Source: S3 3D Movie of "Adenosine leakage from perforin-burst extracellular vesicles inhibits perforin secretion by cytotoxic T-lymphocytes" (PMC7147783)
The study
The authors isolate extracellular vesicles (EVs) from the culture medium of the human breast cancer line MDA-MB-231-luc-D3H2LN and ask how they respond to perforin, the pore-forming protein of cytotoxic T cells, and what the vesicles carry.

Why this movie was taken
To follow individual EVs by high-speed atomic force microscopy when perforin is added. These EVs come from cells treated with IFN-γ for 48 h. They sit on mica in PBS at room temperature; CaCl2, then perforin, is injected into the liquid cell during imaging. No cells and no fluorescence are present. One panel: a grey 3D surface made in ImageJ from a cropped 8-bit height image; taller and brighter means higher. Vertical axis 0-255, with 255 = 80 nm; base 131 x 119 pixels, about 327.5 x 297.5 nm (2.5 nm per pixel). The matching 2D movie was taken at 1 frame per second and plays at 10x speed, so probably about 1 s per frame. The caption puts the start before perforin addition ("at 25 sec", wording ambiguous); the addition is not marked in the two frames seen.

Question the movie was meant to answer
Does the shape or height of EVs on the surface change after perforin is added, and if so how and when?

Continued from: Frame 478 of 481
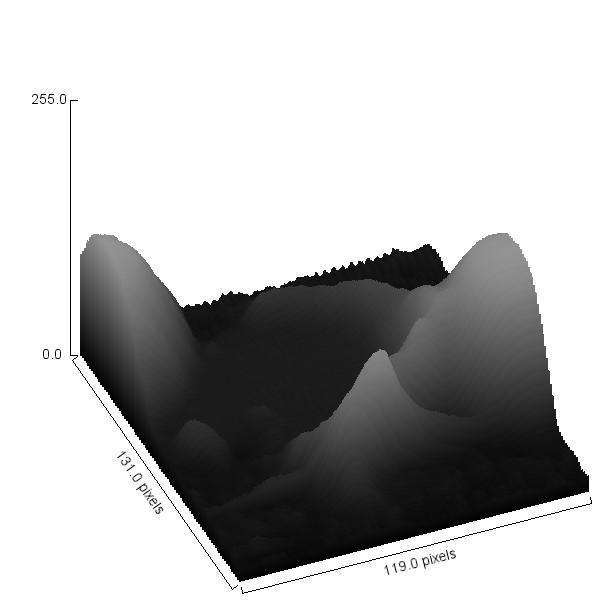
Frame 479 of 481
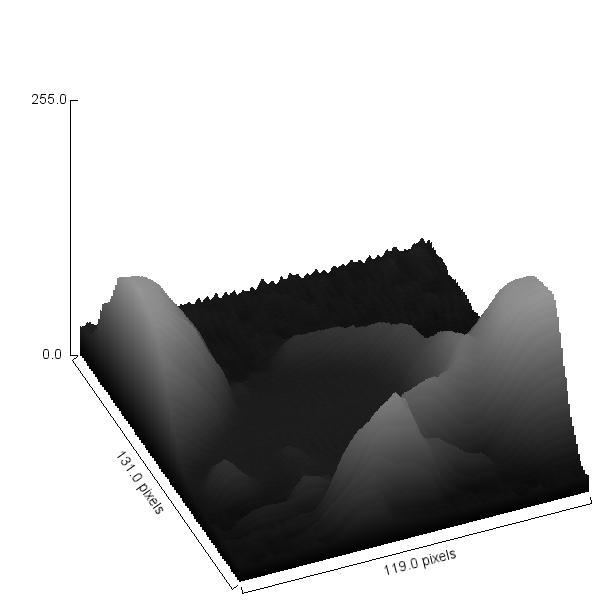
The ruptured EV stays collapsed: its membrane survives another single-frame jolt as a low sheet with the same raised rim, neither refilling nor washing off. The sheet, both flanking EVs and the small mounds shift together toward the near edge by very roughly 40 nm, so the sample moved under the scanner or frames were cut. The rim's lower position is therefore not further flattening. Bare mica now shows behind it, and the sheet lies about 5 nm above that surface with the rim higher still, as expected of membrane remnants stuck to the mica.

The flanking EVs keep nearly the same summit height and remain closed, so the rupture has not spread to them. The rim lying against one of them and the mounds also persist, which suggests attached fragments or contents rather than scan noise, though height cannot identify them.

The front particle follows less exactly: its peak broadens, with a shelf toward that flanking EV. It probably shifted under the tip, or the jolt skewed its outline.

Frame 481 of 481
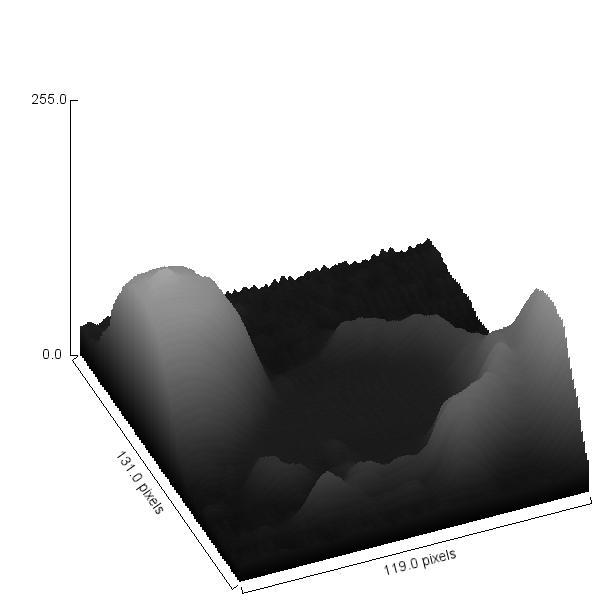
The ruptured EV stays flat to the end: its membrane remains a thin sheet with a low, crescent-shaped rim, showing no resealing or refilling. The sample shifts again, by roughly 30 nm sideways and 25 nm toward the near edge, bringing more of one flanking EV into the crop and removing part of the other, so neither has clearly swollen or collapsed.

The front particle changes most. By frame 480 its peak is gone and only scan-line streaks remain where it sat, so it was probably displaced or dragged apart by the tip. The shoulder on the adjacent EV's near flank at 481 is the end of the ruptured vesicle's rim lying against it, not a change in that EV. Small mounds remain, perhaps fragments.

Overall, one large EV lost height from about frame 190, quickly at first and then slowly after a pause. It flattened sharply near 452-457 and burst at 467, while two stayed tall. Uneven perforin attack or unequal membrane resistance could explain this, if addition was near 25 s. The paper's calcium-only movie also shows an EV sinking slowly but none bursting. So the slow loss need not be perforin's work; the burst is its better candidate, though that movie is shorter and its EVs came from untreated cells.

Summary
The EVs are closed lipid vesicles on mica, held up by membrane stiffness, contents and osmotic balance. Perforin is known from other work to bind membranes with calcium and insert pores [PMC8704153], which could let contents out.

Three large EVs stood as domes at frame 1, the tallest roughly 70 nm high. It kept its height until about frame 189 (3 min at 1 s per frame). It sank by about 8 nm by 213, paused near 62 nm to about 320, then declined slowly to about 50 nm by 420 and 48 nm by 447. From 451 to 457 it dropped to about 31 nm while widening by about a fifth. At 467 a hole opened beside the front particle and widened over 6-7 s. It left a flat sheet about 5 nm high with a crescent rim.

The two flanking EVs, both cut by the crop, stayed tall. The small front particle changed shape reversibly, dragged along scan lines, until it lost its peak at the end. Sudden shared jumps (56, 214, 321, 370, 479) reflect sample movement or cut frames, so times are approximate. The pointed cap on shoulders on the tallest EV is a step in the grey height scale, not a membrane structure.

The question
Partly answered. One EV clearly changes shape and height: compare frames 1 and 177 (tall dome), 277 (lowered), 428 (low dome), 457 (flattened) and 481 (burst remnant). The flanking EVs keep their heights, which argues against a baseline shift and shows that not every EV responds within this time.

The movie does not prove that perforin is the cause. Addition is unmarked; a faint dropout at frames 19-20 could be an injection. If the caption's 25 s is playback time, addition would fall near frame 250, after the first height loss. In the paper's calcium-only movie of EVs from untreated cells, the tallest EV also sank, from about 58 to 42 nm in five minutes, widening without bursting. Slow lowering is therefore not specific to perforin. Bursting is the better candidate, and perforin-treated EVs from untreated cells also burst. But the calcium-only movie ends before the time this EV burst, and tip contact is not excluded. IFN-γ EVs scanned as long, with calcium but no perforin, are needed.

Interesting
1. The tallest EV sinks slowly by about 24 nm (190-447) with little widening, then drops 14 nm in six seconds while spreading (451-457). The membrane may first leak and then lose tension, or yield to adhesion and the tip. I am confident of the two rates, unsure of the cause. Test: measure heights across many EVs at different tip forces, with and without perforin, alongside dye release.

2. The hole opens at the side facing the small particle that the tip drags about (467). Contact there may have torn a weakened membrane, or this may be chance. This is a guess. Test: compare where holes start in isolated EVs and in EVs touching other particles, at lower tip force.

3. The burst EV leaves a flat floor about 5 nm high, bordered by a raised rim and small mounds (473-481). The height fits one bilayer on mica [PMC3588056]; the rim may be folded membrane, trapped contents or fragments. I am fairly sure of the form, not its composition. Test: add membrane dye, protease or RNase, and image at high resolution for perforin rings.

